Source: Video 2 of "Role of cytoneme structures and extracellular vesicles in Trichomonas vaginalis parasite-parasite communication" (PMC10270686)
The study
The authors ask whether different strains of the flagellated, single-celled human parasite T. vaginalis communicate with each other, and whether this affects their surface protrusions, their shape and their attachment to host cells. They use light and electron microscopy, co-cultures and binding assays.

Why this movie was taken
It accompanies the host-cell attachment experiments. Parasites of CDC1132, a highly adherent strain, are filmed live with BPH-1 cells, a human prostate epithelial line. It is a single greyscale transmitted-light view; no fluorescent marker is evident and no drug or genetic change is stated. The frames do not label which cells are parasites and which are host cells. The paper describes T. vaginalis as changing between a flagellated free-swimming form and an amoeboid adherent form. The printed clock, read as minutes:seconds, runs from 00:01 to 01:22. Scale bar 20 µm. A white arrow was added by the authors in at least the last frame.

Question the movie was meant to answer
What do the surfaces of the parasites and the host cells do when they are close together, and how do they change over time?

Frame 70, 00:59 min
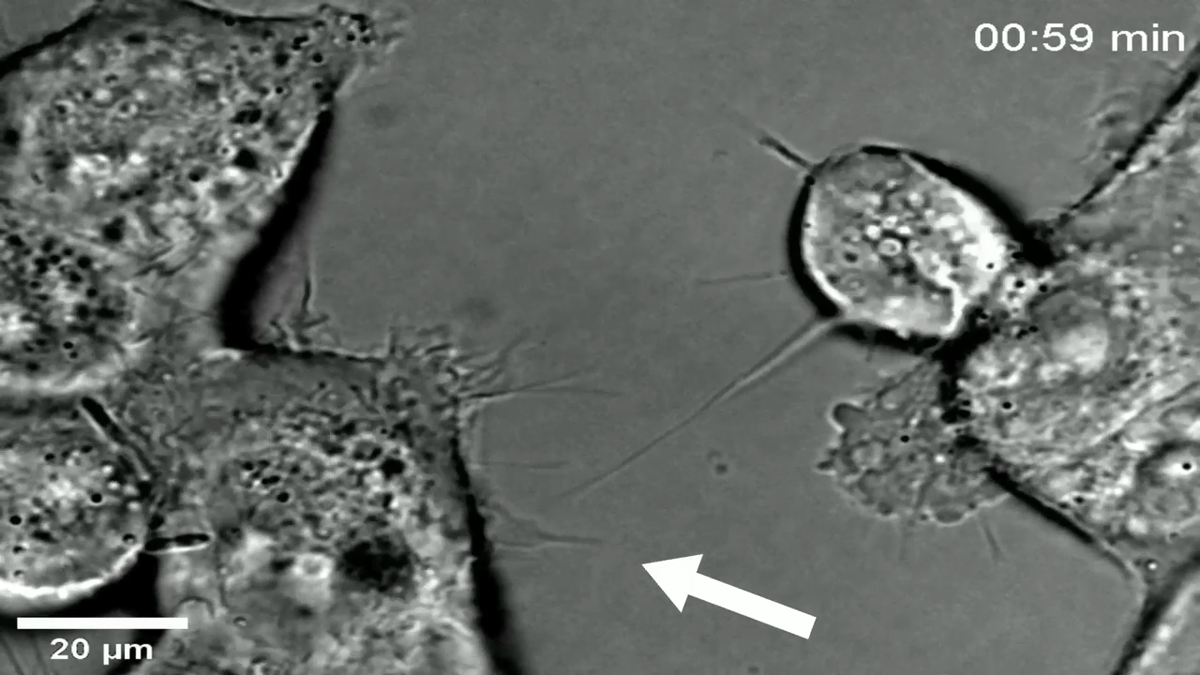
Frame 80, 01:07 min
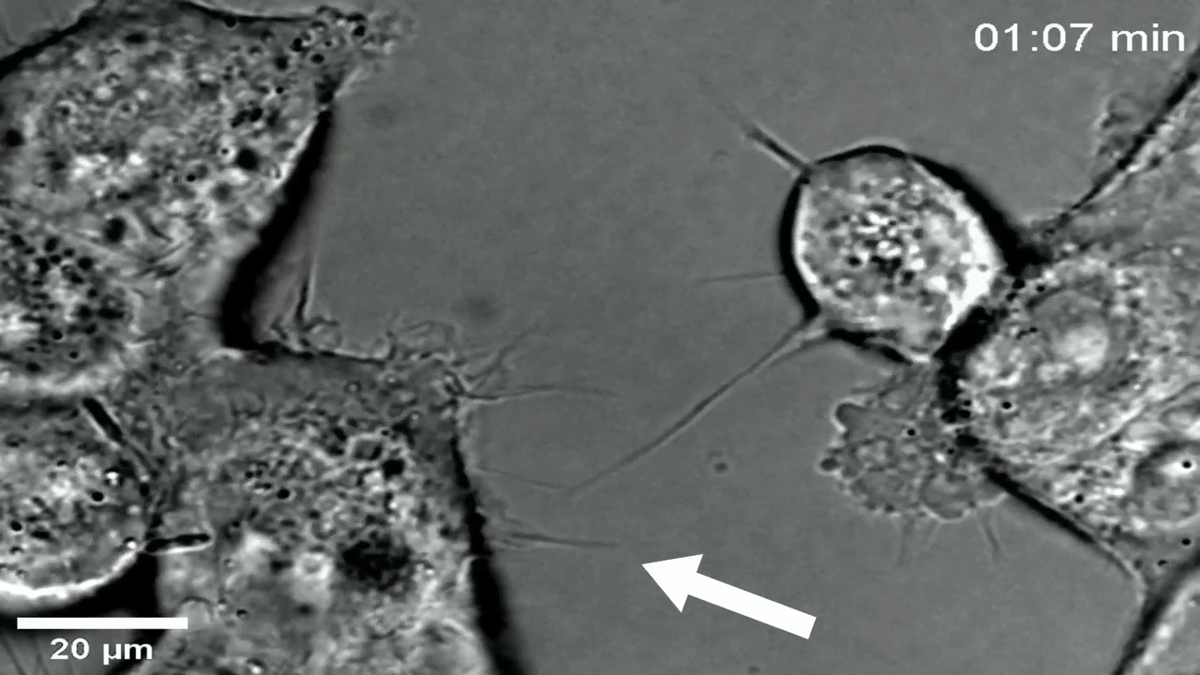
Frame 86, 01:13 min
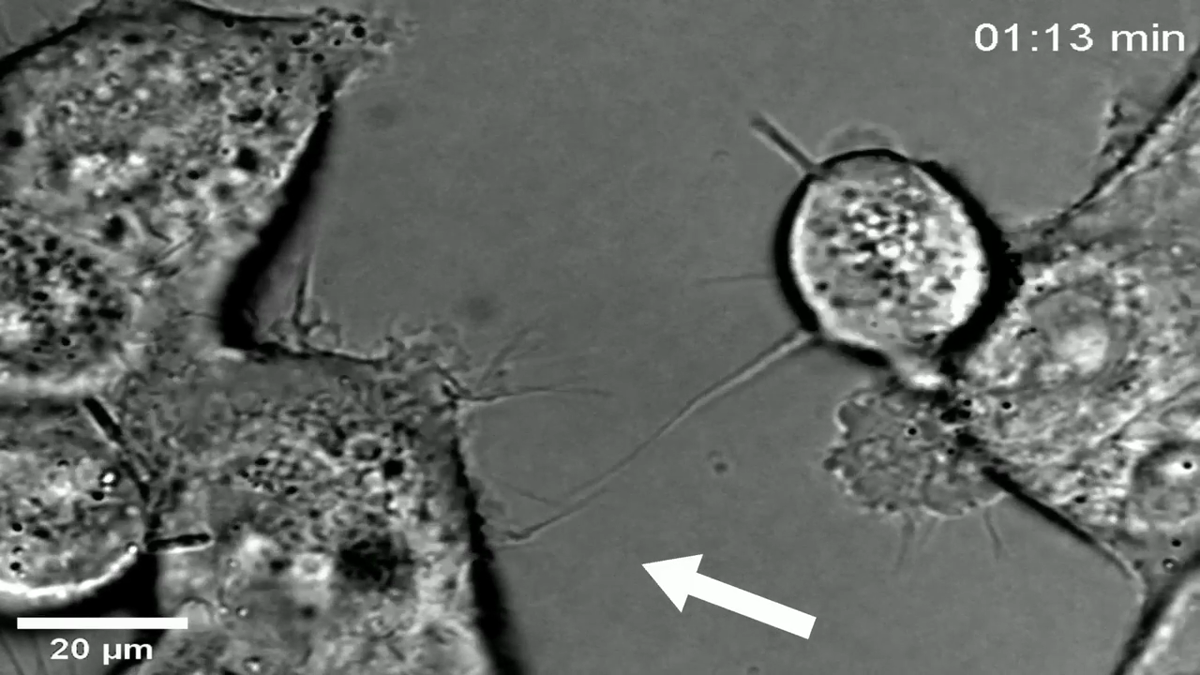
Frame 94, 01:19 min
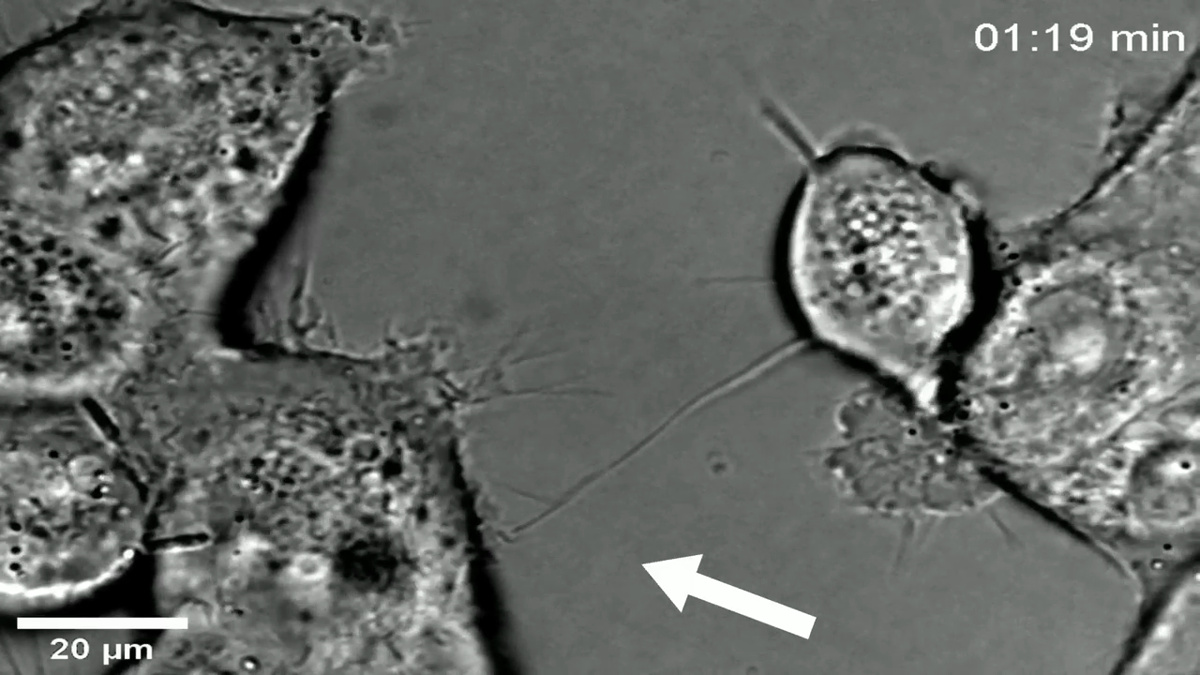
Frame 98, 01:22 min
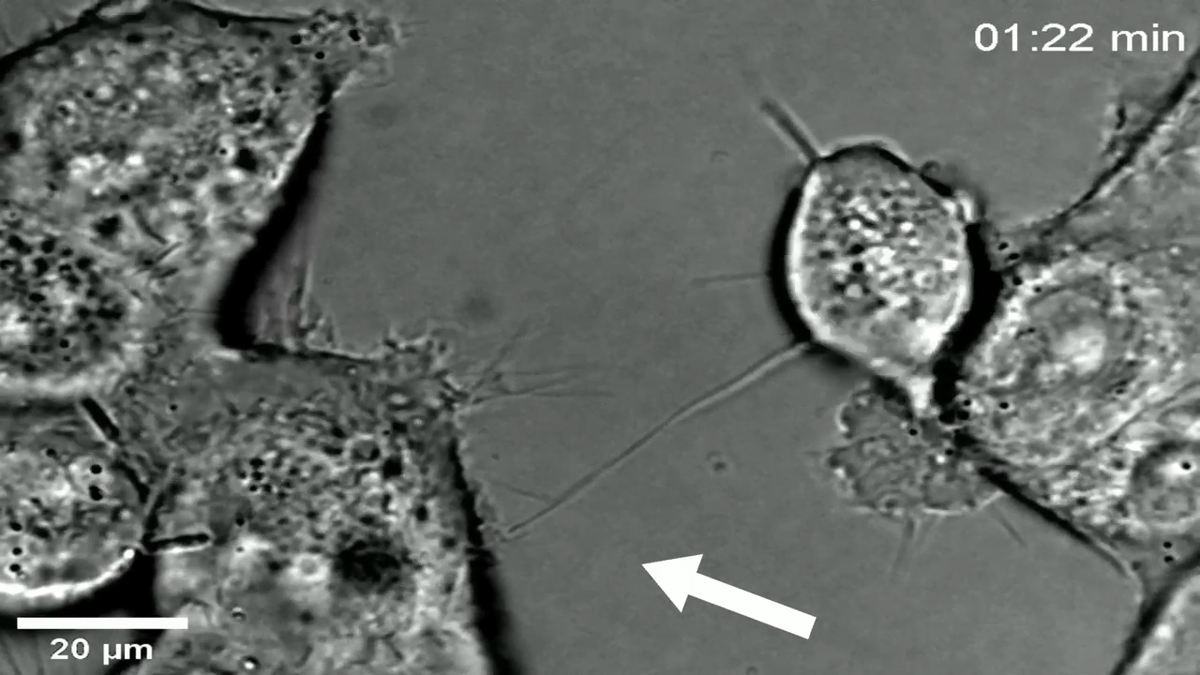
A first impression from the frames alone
A spike from one cell swings over and zips sideways onto a process from another, leaving a persistent branched strand. The frames show a nearly horizontal spike (01:05-01:08) tilting at 01:11, lying parallel to the long process at 01:13 as a second line, then collapsing with it into one higher-contrast line by about 01:15 that lasts to the end. The spike moves; the process keeps its course. Filopodia are known to pivot and to adhere laterally, but side-by-side capture between a parasite and a host cell is not in the background. Adhesive zippering is my inference; membrane fusion and transfer are not shown. If ownership is as supposed, the host surface would take an active part in making the bridge.

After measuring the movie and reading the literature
Two cells' thin processes swing together and merge
In one event in a film of parasites with human prostate cells, a thin spike from one cell group swings about 30 degrees in five seconds, lines up beside a long process from a cell across the gap, and the two then look like one strand; whether they truly stick together, and which is parasite and which is human, is not shown.

What cannot be settled first: no membrane dye, z-stack or pulling test exists, so ownership and adhesion are untested; the count is one event in one movie.

Across a gap, a compact cell holds out a long process. In frames 2-7 a faint line continues from it to the opposite edge and is lost by about frames 11-15. Later that edge pushes out a triangular sheet that narrows into a spike. The spike sinks slowly, reverses at frames 79-80, and swings: +2.5 degrees at 01:09, +17 at 01:11, +29 at 01:13, at nearly constant length. At 01:13 it is a resolved second line beside the process; a second later one line remains, near the process's course and with about the summed contrast. The formerly blank stretch is now a strong line until the end, 8 s later.

The first reader's observation is right, with corrections. It rests on five independent images. The swing starts before visible contact, so capture does not explain its start. The 'branch' is a third spike that already reached the process tip, and it does not move with the strand afterwards, so a bonded branch is not shown. A fainter link to the same spot existed at the start.

Adhesion is the best reading, about 60%: two parallel lines collapse rather than cross, remain merged and straighten. But my test of joint movement is inconclusive. Correlation after merging is 0.98, yet it was 0.83 before; step correlation rises from 0.31 to 0.62 at one position, is unchanged at another and falls to 0.07 nearer the cell, with nine images only. Overlap at different heights stays possible. A travelling zip is not resolved; fusion is not shown.

Ownership: the authors title the movie as CDC1132 cytonemes touching BPH-1 cells. Yet the compact cell shows no beating flagella by a measure that detects them in Video 1. A rounded human cell is a serious alternative, and filopodial zippering between prostate cancer cells is known.

The paper reports cytoneme-host contact and shows a forked cytoneme among host microvilli in fixed cells; I found no account of the swing or merging, and its summary scheme shows no host protrusion. Pivoting filopodia, mutual cytoneme contact and shaft zippering are known elsewhere. The swing, 6.6 degrees per second, is fast beside cell-line means of 0.1-0.5 but slower than the macrophage value. I rate this a real single event, a new case of a known kind.

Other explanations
1. Alignment at different heights, without adhesion: about 25%. For: single-plane brightfield, additive contrast, inconclusive coupling test. Against: parallel collapse and 8 s without separating.
2. Process grew to the edge while the spike withdrew: about 5%. Against: frame 86 resolves the spike beside the process.
3. The process's distal part went out of focus and returned: about 10%. For: faint line to the same spot in frames 2-7. Against: a separately visible spike swings into the gap, and final contrast (about 14-18) far exceeds the early 2.3-3.5.
4. (Ownership, separate axis) both protrusions are human and the compact cell is a rounded BPH-1 cell: about 40-50%. For: no beating flagella beside it; variation median 0.77 against background 0.74-0.82, while the same measure gives 7.3 in the flagellar zone of Video 1. Against: the authors' title names CDC1132 cytonemes touching BPH-1; flagella could lie hidden or out of focus.

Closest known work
Nearest for the topic: PMC10270686 (source, opened): same movie; reports cytoneme-host contact and a forked cytoneme in fixed cells. Left as new: the live swing and lengthwise merging of two opposed protrusions, once.
Nearest for the mechanics: PMC5478281 (opened at passages): axon shafts zipper by adhesion against tension, with perturbation tests; same cell type on both sides.
PMC9203819 (opened at passages): source and recipient cytonemes orient to each other and contact transiently at tips; Drosophila, known molecules.
PMC3788765 (opened at passages): dendritic filopodia-filopodia contacts stabilised by ZO-1.
PMC5261017 (opened at passages): filopodia zippering between prostate cancer cells; makes a host-host version ordinary.
PMC3369929 (opened at passages): filopodia of HIV-infected dendritic cells pivot at the base at um/s and tether T cells.
PMC8960877 (opened at passages): filopodia rotate and sweep, means 0.1-0.5 deg/s in cell lines, 1.2 rad/s cited for macrophages.
PMC10270684 (commentary on source, opened at passages): no host capture in the passages returned.
PMC3791455 (search only): macrophage filopodia hook bacteria.

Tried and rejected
Drift and repeated frames as the cause of the swing: repeats exist but cannot make it. Coupled motion as proof of adhesion: tried and not decisive; my earlier wording on it is withdrawn. Third spike as a bonded branch: against, position correlation with the strand -0.31 to -0.40 and step correlation -0.49 to -0.61 after merging, n=9. Tracking two upper filopodia as a stillness control failed (no detections), so stillness is by eye only. Automatic traces in frames 64, 81 and 86 jumped lines and were not used. Distal contrast in frames 39-46 is contaminated by the growing sheet, and blank controls after frame 26 by the arrow. Flagella as identity test: none seen, not decisive.

